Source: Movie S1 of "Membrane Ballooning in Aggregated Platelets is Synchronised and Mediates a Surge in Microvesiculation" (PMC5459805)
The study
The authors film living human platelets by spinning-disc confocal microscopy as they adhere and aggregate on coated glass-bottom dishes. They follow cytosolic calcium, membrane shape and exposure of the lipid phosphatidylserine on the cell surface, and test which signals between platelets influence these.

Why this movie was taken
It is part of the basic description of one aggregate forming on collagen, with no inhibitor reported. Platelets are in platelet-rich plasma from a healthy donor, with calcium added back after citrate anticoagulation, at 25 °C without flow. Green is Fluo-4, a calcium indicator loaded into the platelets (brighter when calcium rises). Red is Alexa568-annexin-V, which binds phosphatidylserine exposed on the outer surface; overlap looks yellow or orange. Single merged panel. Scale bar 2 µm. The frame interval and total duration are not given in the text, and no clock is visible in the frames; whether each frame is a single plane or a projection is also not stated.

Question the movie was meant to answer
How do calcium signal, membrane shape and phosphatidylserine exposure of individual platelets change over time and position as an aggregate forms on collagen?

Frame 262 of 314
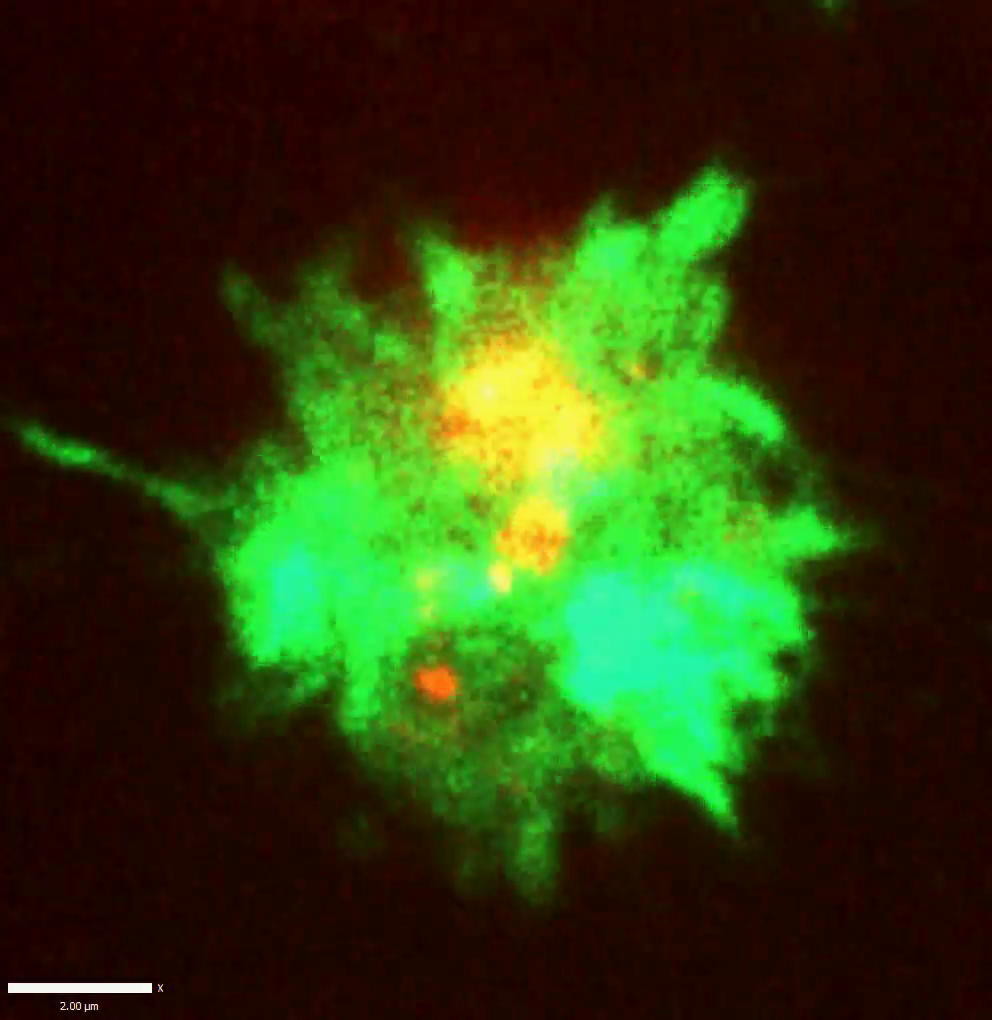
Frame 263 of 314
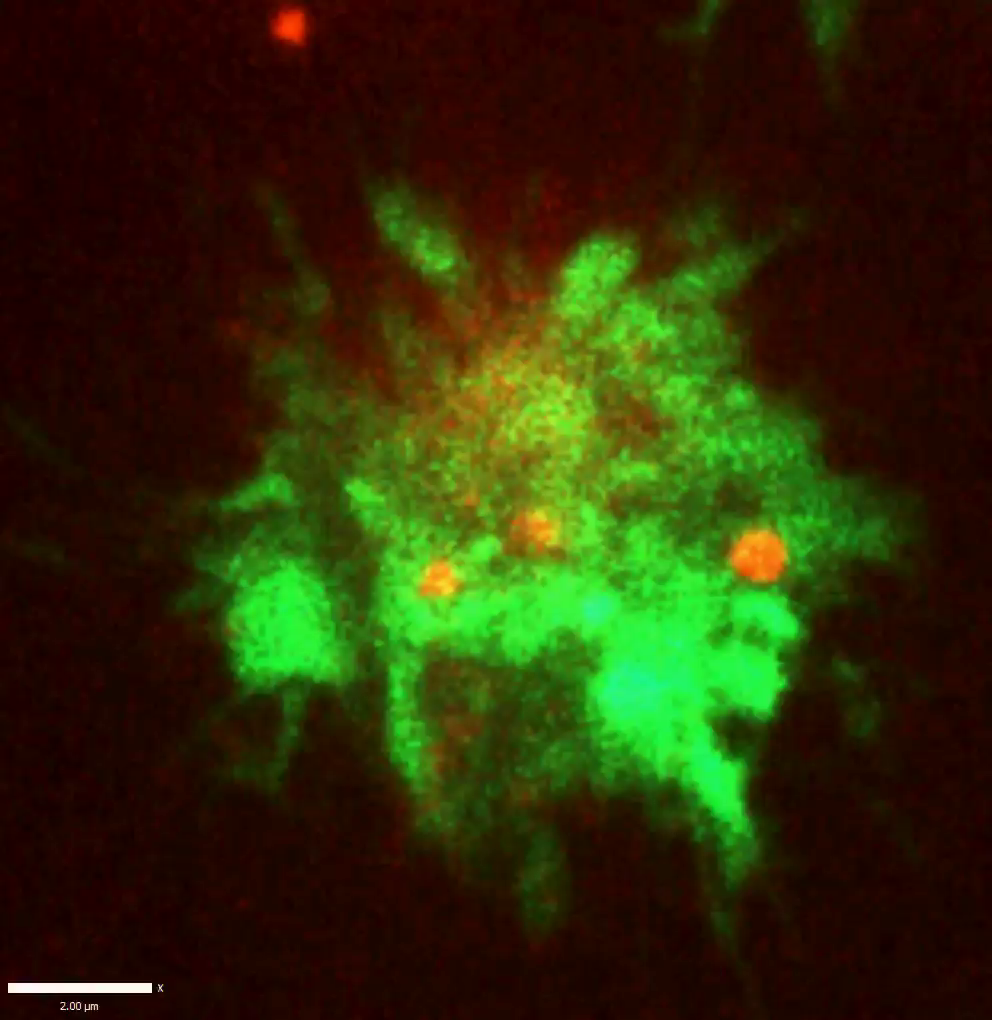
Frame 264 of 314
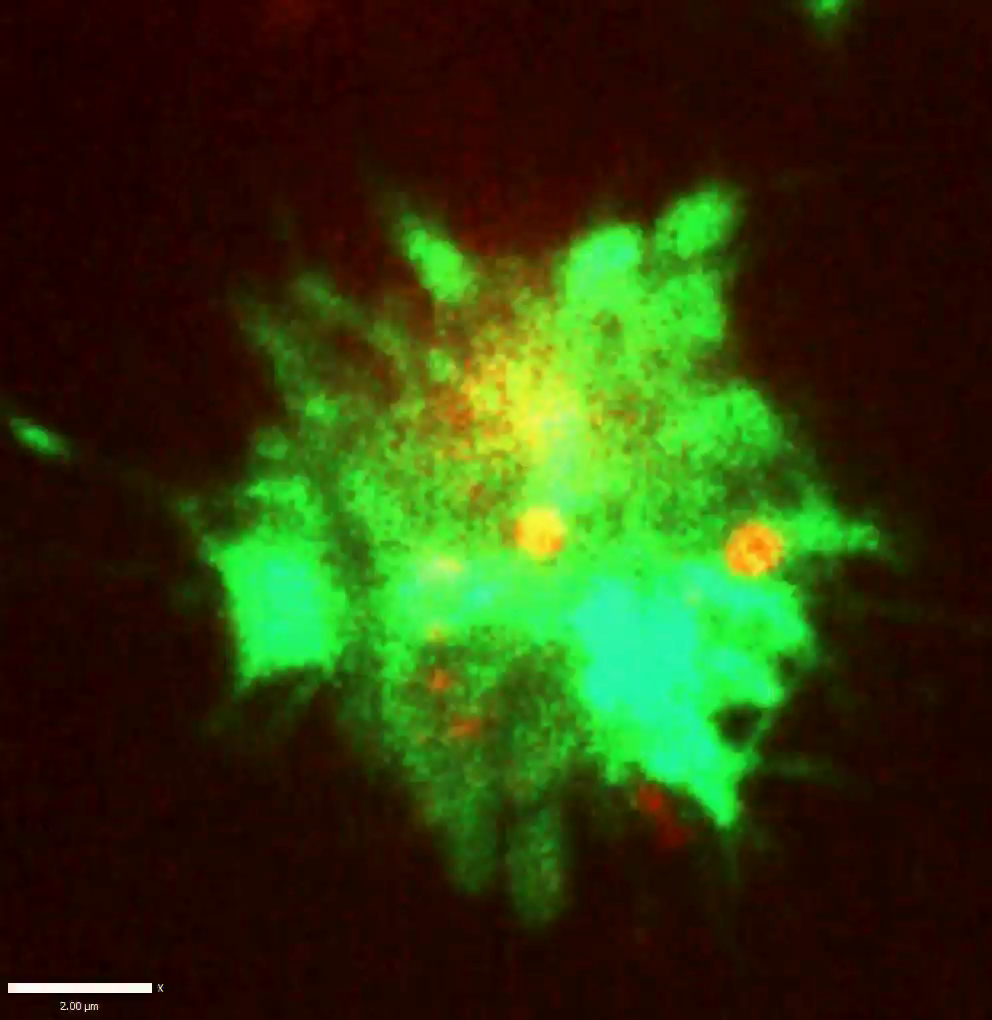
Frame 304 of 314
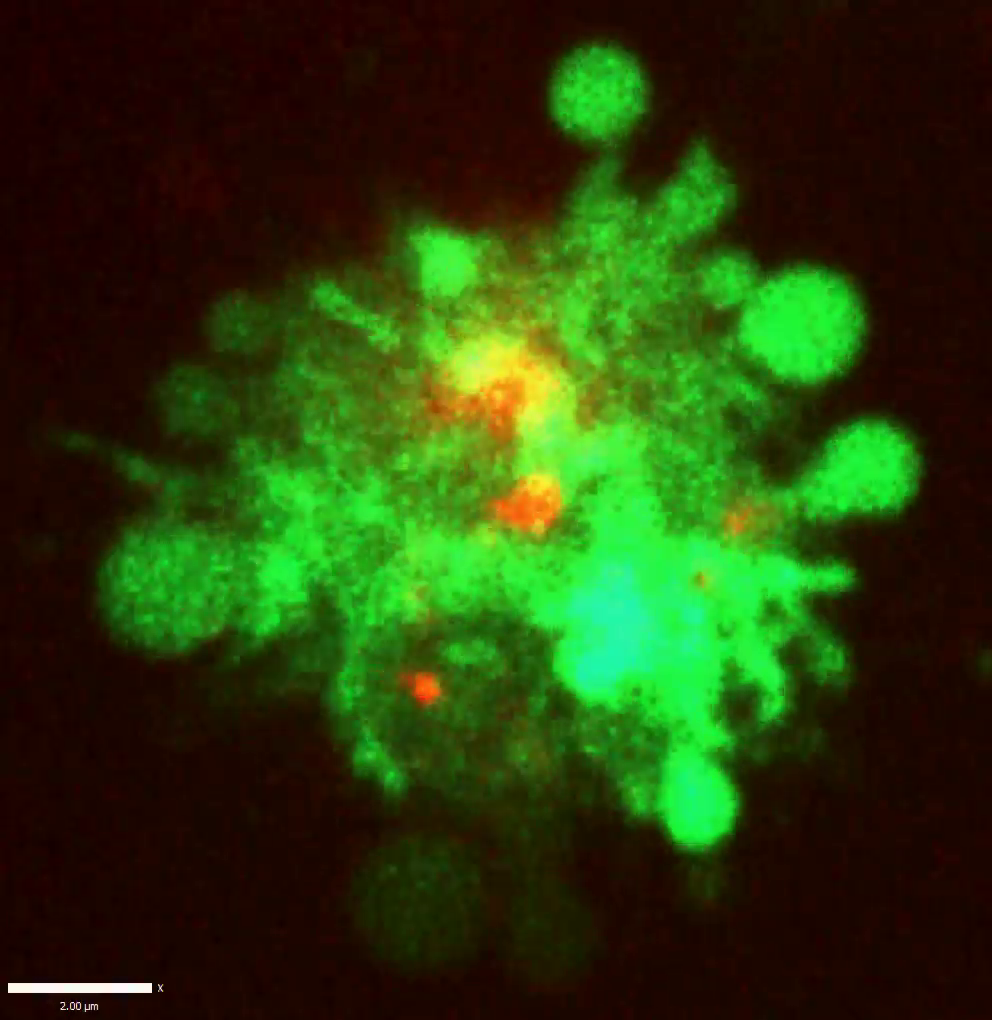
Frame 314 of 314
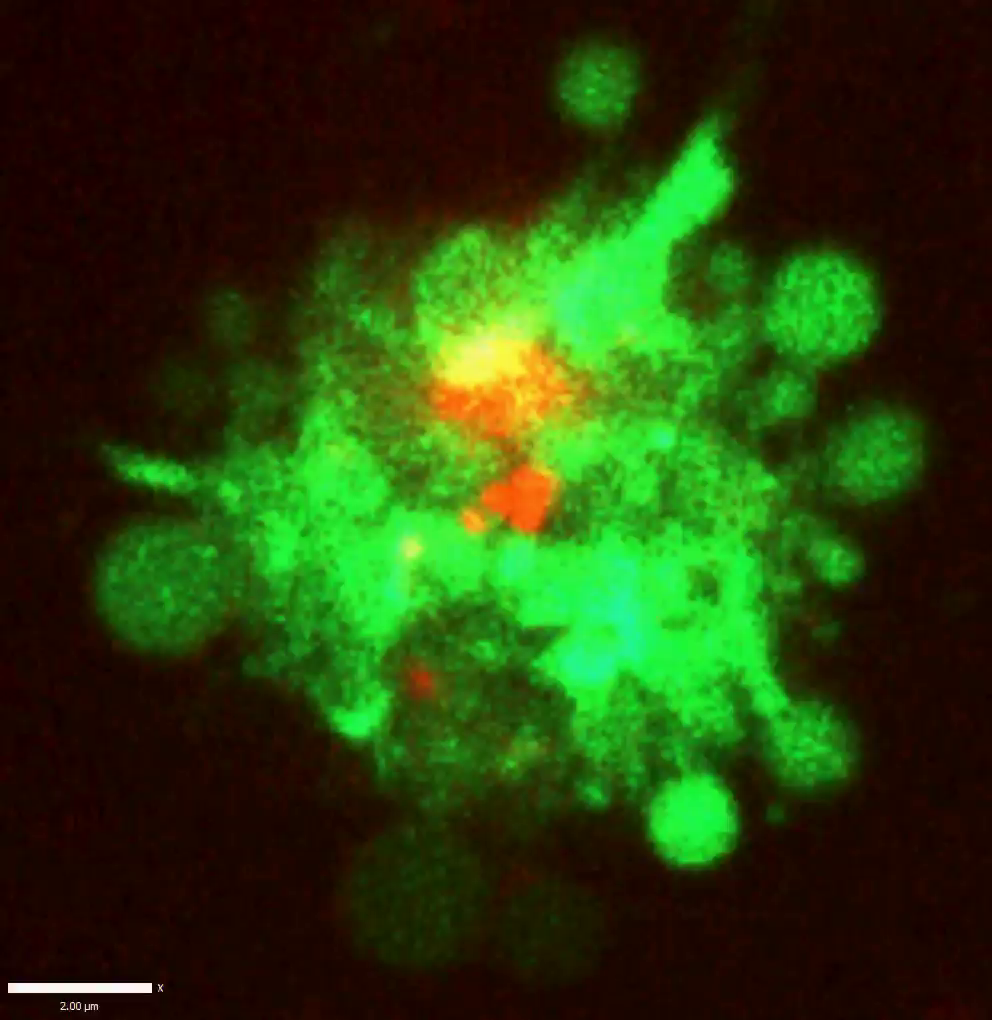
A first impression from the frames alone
Ballooning starts almost together in platelets all round the rim after a long balloon-free period. For more than 260 frames the rim makes only filopodia, points and fingers. Smooth spheres then appear below (about 278-287), on the left (287), at the upper right, right and top (by 296), and below the saturated core (by 304). These sites seem to belong to different platelets with different calcium histories, yet all switch to swelling within roughly 10% of the movie. Inference: a shared trigger, such as a secreted agonist, thrombin, contact or channel-mediated coupling, or a common clock started by collagen contact, may synchronise ballooning. In other work, ballooning is driven by sodium, chloride and water entry in single platelets; coordination across an aggregate would be a further property. One aggregate, focus changes and an unknown frame interval limit the claim.

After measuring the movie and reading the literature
Known joint ballooning of platelets around a clump
In this one clump, platelets at nine places round the edge swell into balloons within about two minutes, which is the effect the source paper was written to report and attributes to thrombin made in the clump.

What could not be tested comes first: the files hold one PRP aggregate on collagen, no matching inhibitor movie and no z-stack, so the cause rests on the paper's own experiments.

The observation is sound. Nine of nine measured rim sites, in this one aggregate, inflate late. A forerunner at the bottom rises at frame 272, the left and bottom left at about 285, the upper left, top, upper right and right at about 292-295, and a point under the bright lower core by about 302. The buds grow smoothly after the position jumps at 247-264, so refocusing does not explain them. Even spreading of onsets is rejected (0 of 200,000 simulations), but that does not separate a signal from a common clock. 'Balloon-free' is slightly too strong, because round bodies appear briefly at frames 54-108.

The inference is the paper's title. Fig. 1B prints this movie and Fig. 1C counts its balloons. The authors report that blocking phosphatidylserine, thrombin or PAR1 removes most synchrony, that ADP, thromboxane and connexin blockers do not, and that separate aggregates are not synchronised. Thrombin from the core is therefore the best explanation, with bulk clotting time the main rival. The other movies help little: S3 shows a loose cluster by eye that my measurement does not confirm, and absence in S4 is by eye only.

Several results go against a tidy story. Calcium fluctuation falls before the burst but rises again at frames 241-280, and saturation hides part of it. Red jumps 2.8-fold in one frame at 256 in empty background, about a minute before the first balloon; an acquisition change or reagent addition fits, an intervention cannot be wholly excluded as a trigger, and the matching annexin jump in Fig. 2B-i should not be read as sudden exposure. Five of five balloons lack an annexin rim at frames 304 and 310, whereas the model in Fig. 7 draws them as phosphatidylserine-positive; later exposure is possible, as the movie ends within about two minutes. Panels 3 and 4 of Fig. 1B come from near frames 60 and 86, yet their arrows in Fig. 1C sit on the rise. Times assume about 3.5 s per frame, inferred from that same step.

Position round the rim did not predict onset (rho 0.14, p 0.17). Real, but it is the source paper's headline: low interest.

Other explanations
1. Common clock (bulk plasma clotting or time since recalcification) without signalling inside the aggregate: about 0.17. For: field-wide balloon counts rise together at about 15-25 min (Fig. 4C). Against: paper states no synchrony between aggregates; Fig. 1F shows two aggregates with separate onsets, but only a few minutes apart.
2. Acquisition change or added reagent at frame 256, with position jumps at 247-263 (light dose, handling): about 0.07. For: first balloon 16 frames later, about 1 min; Fig. 2B-i draws the ballooning arrow at that step. Against: balloons also form in S3, green only; reported drug sensitivity. Untested here.
3. ADP, thromboxane or gap junctions: about 0.04. Against: paper's blockers.
4. Focus artefact: about 0.01. Against: smooth growth of buds. No z-stack available.
5. Independent chance: below 0.01, uniform null only.
A wave round the rim is a sub-hypothesis, not supported (rho 0.14, p 0.17, nine sites).

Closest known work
PMC5459805 (opened): same movie, observation and inferred shared trigger. New here: only site-by-site onset frames.
PMC10514327 (opened, passages): ballooning on collagen driven by sodium, chloride and water entry, reduced with CLIC1 loss; no synchrony in passages read.
PMC6012506 (opened, passages): AQP1 deletion has little effect on ballooning but reduces spreading; no synchrony in passages read.
PMC6717295 (title and abstract opening only): histone H4 causes ballooning of circulating platelets.
Agbani 2015, Circulation: known only from reference lists and the source's reference to single cells.

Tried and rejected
Fixed-disc intensity thresholds failed next to bright neighbours. The new-blob measure for S3 and S4 was confounded by arrivals and spreading, though it also showed the S1 burst. Travelling wave: not found. Refocusing: rejected. Calcium synchrony: unresolved (saturation, merged 8-bit display). Annexin rim on new balloons: none in 5 of 5. Laplacian focus metric: uninformative.

